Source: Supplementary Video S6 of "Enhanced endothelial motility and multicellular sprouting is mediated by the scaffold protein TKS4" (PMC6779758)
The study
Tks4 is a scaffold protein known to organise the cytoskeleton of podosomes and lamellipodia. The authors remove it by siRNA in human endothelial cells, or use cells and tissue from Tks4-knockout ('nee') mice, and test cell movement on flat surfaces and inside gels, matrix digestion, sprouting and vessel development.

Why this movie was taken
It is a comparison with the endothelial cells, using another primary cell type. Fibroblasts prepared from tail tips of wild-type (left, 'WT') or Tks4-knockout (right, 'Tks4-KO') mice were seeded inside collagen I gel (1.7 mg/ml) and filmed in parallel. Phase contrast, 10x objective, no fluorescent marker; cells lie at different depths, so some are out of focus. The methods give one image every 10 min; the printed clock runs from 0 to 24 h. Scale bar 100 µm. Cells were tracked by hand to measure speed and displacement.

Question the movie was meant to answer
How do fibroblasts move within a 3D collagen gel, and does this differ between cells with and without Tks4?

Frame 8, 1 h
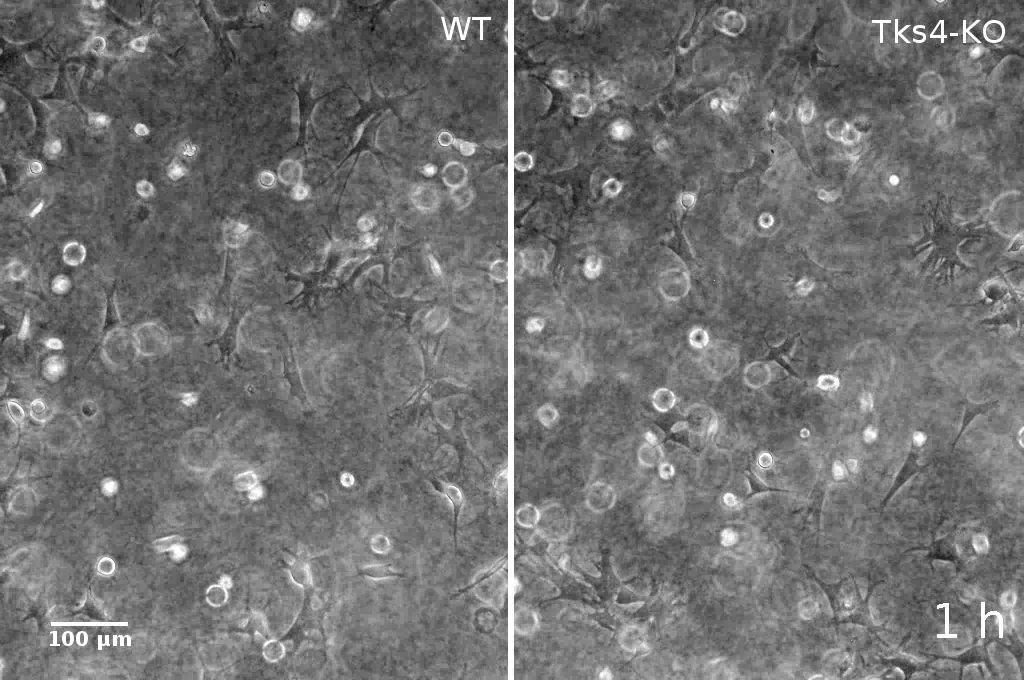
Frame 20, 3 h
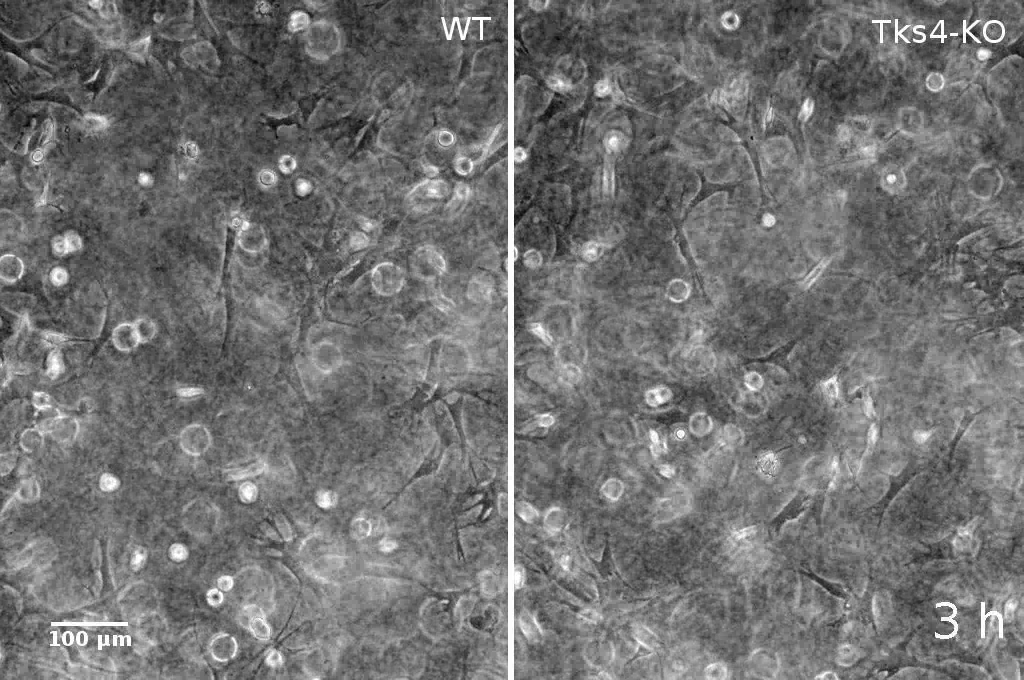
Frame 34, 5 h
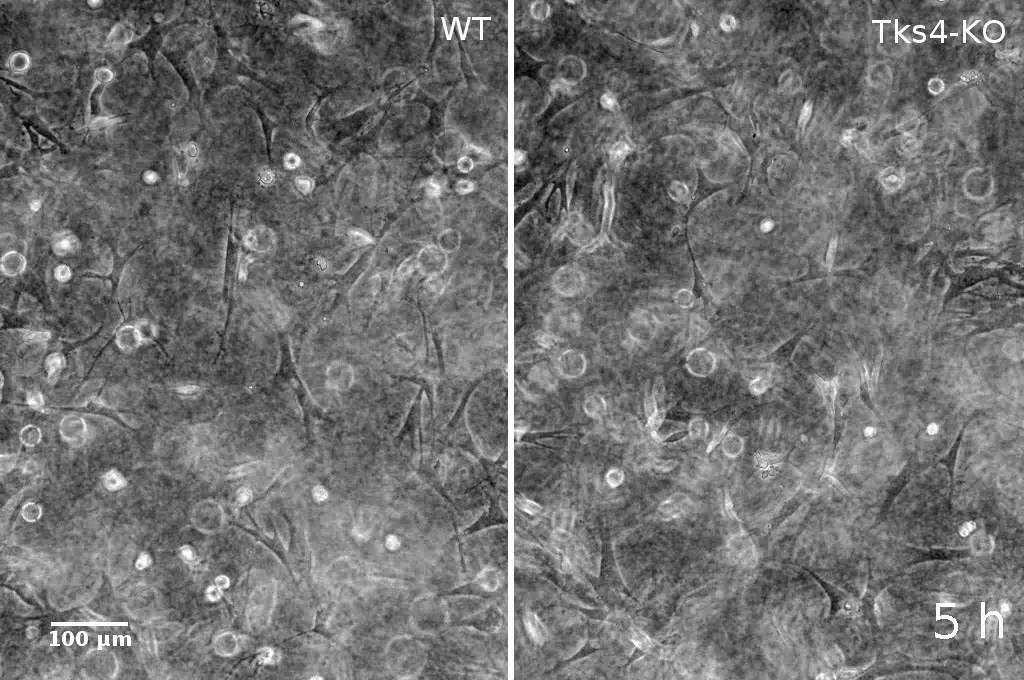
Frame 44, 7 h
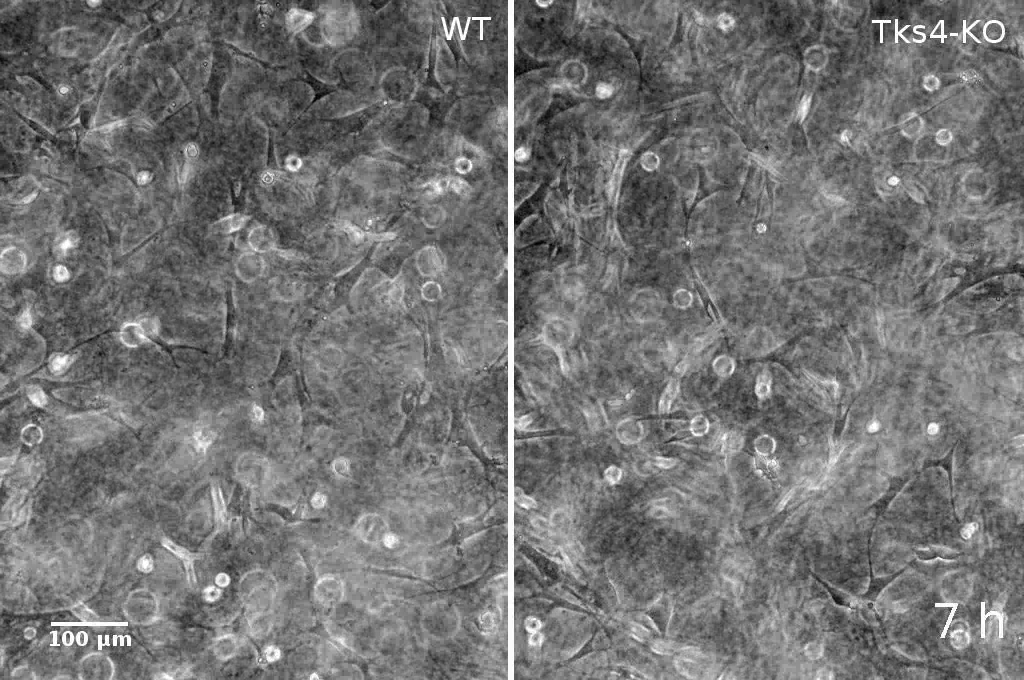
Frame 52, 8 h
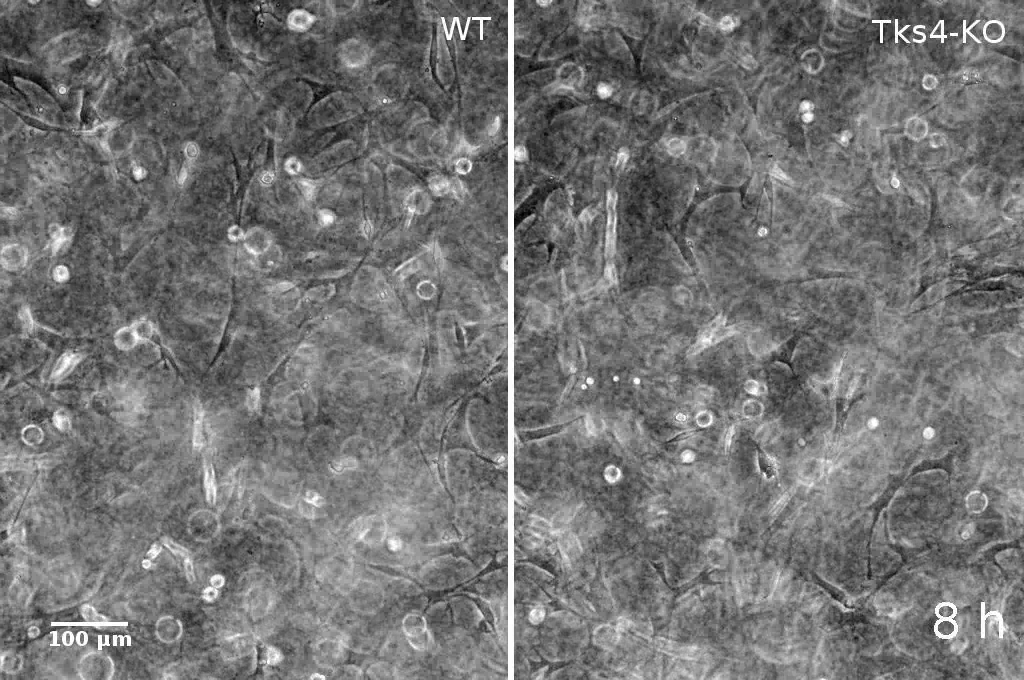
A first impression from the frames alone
A round cell turns granular while a spread neighbour is on it; the neighbour vanishes, and a smooth living cell later emerges at the clump. Seen: a spread, armed cell lies against a smooth round cell at about frames 5-9. By frame 13 the round cell is a granular, blebbed ball with the neighbour reduced to a stalk, and by frame 18 the neighbour is gone. A round ring-shaped cell overlies the clump at frames 43-44 and is gone at 47. A smooth dark pointed cell is on the clump at 52, a clear ball sits beside it at 56-58, dark arms spread at 64, and a spindle detaches by about 77, leaving the clump. The notes read this as death followed by a visiting neighbour. Inference: the order also allows the neighbour to have triggered the death, crawled into or over the dying cell, or stayed hidden in or under it for hours before leaving. Cell-in-cell invasion and engulfment are known in other systems. A chance death with overlap in depth is the simple alternative.

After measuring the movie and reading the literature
Cell moves onto dying neighbour, apparently divides there
In one event in a collagen gel, a round fibroblast suddenly breaks into grains about 10 µm from a spread neighbour, the neighbour moves onto the remains, and a living cell, probably the same one, later appears to divide there and its two offspring leave while the remains stay.

This rests on one event in one focal plane. The tests that would settle it (death marker, nuclear label, z-stack, labelled cells) cannot be run on this file.

Stepping through the 10-min frames changes the first reader's story. The round cell in the Tks4-KO gel is smooth and nearly still through frame 9 and granular in frame 10. Brightness scatter round its ring rises from 8-16 to 25-36, and its centre shifts about 3 px right and 3 px toward the star-shaped neighbour. That neighbour had been there since frame 1, close but not pressed on: by eye some 10 µm of gap remains in frame 9. Contact and breakdown appear in the same interval; contact first is not shown.

The neighbour did not simply vanish. From frame 11 to 17 it bends round the dying cell, narrows to a tail and is drawn onto it. Thin processes then come out of the granular mass, and at 42-55 a smooth dark cell with an arm is plain on it. I infer that it is the same cell; grains hide it at 17-40, and my area measure, meant to test for a second cell inside, was too unstable to support this. The ring at 43-44 is an out-of-focus cell.

The clear ball followed by dark arms is best read as a division: a ball at 56-58, two lobes at 59, two spreading cells at 60-72. A similar doublet occurs in WT at 17-18, also next to a small round body, so place may be coincidence. By 77 the clump is bare, and it stays to frame 148.

Did the neighbour cause the death? Probably not. Of three breakdowns whose onset I could date, only this one had an in-focus spread neighbour so near. A WT round cell granulates at 3-4 with no spread cell touching it, though an out-of-focus round cell lay beside it; a WT spindle cell fragments at 66-82 and its debris lasts. An unseen process is not excluded. No event rate is claimed, because the texture detectors failed their controls. S4 and S5, other cell types, were only sampled and show no full repeat.

The paper's Figure 5, text and supplement report motility only. Fibroblasts taking up dead cells is known, and uptake of same-type dead cells has been studied against the cell cycle in a paper I did not open. What remains as new is a single case: hours at a corpse, an apparent division there, and departure without clearing it. Cause, engulfment and any link to division are untested.

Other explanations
A. The neighbour triggered the death (0.15; cause otherwise unknown 0.15). For: granulation, the shift toward the star and gap closure fall in one interval. Against: the star had been there since frame 1, about 10 µm away with no clear contact by frame 9; a WT cell granulates at 3-4 without a touching spread cell, although an out-of-focus round cell lay beside it. An unseen thin process is not excluded.
B. The neighbour left out of focus at 16-18 and a different cell came by 42 (0.25). For: at frame 16 its tail reaches another cell below; identity is hidden at 17-40. Against: that other cell derives from the bright round cell at lower left and is a separate body at 13-20; no outgoing star cell is seen; processes keep coming from the clump.
C. Overlap in depth only, no physical contact (0.15). Against: the star bends round the clump at 11-16 and both are in focus together. One plane cannot settle it.
D. The neighbour crawled inside the dying cell, entosis-like (0.03). No vacuole or crescent seen; the dying cell was already breaking up.
E. The ball is a large bleb or a second dying cell, not a division (0.1). Against: it becomes two lobes which then spread and leave.
F. The granular cell itself recovered (0.03). Against: the clump remains to frame 148.

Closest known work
Nearest paper opened: PMC7461560 (passages read). Human dermal fibroblasts actively move to and take in secreted melanosome clusters (time-lapse) and internalise apoptotic melanocytes. Same: fibroblast moving to dying-cell material. Differs: other cargo, culture layers, uptake shown with markers. Left as new: a spontaneous death in a 3D gel with a neighbour staying for hours, an apparent division at the corpse, and the corpse left behind; n = 1.
PMC5712531 (passages read): review; fibroblasts have long been known to engulf apoptotic cells, and engulfing cells can in some cases cause death ('phagoptosis').
PMC7864402 (search result only, a check, NOT opened): probably the closest by subject; homotypic non-professional phagocytosis of dead cells by normal mesenchymal and epithelial lines, increasing through the cell cycle by its title. Same: own-type dead cells, link to cycle. Differs: dead cells added to adherent layers. Because it was not read, it may already hold the corpse-and-division link.
PMC6400930 and PMC11578469 (search result only): epithelial stem cells take up apoptotic bodies and are stimulated to divide; zebrafish.
PMC5505699 (search result only): mitosis can drive entosis in epithelia.

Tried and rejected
Fine-texture energy and local-extrema counts as granularity detectors: both failed the positive control, since bright ring edges score as high as grains; no event rate is claimed, they only pointed to clumps to view. Clump area by texture mask, to test whether a second cell was inside: unstable (410-458 px in frames 1-6 but 1347 and 1329 at 7-8, before any granulation; about 920-1060 at 10-40; up to 2559 later from neighbouring texture; 1460 at 101-150, after the cells had left). It does not support a second cell being inside and was not used. Automatic star-cell gap: wrong object in several frames. Duplicate or spliced frames: no near-identical successive frames. Entosis and recovery of the dying cell rejected, see rivals. No WT-versus-KO comparison: single events.

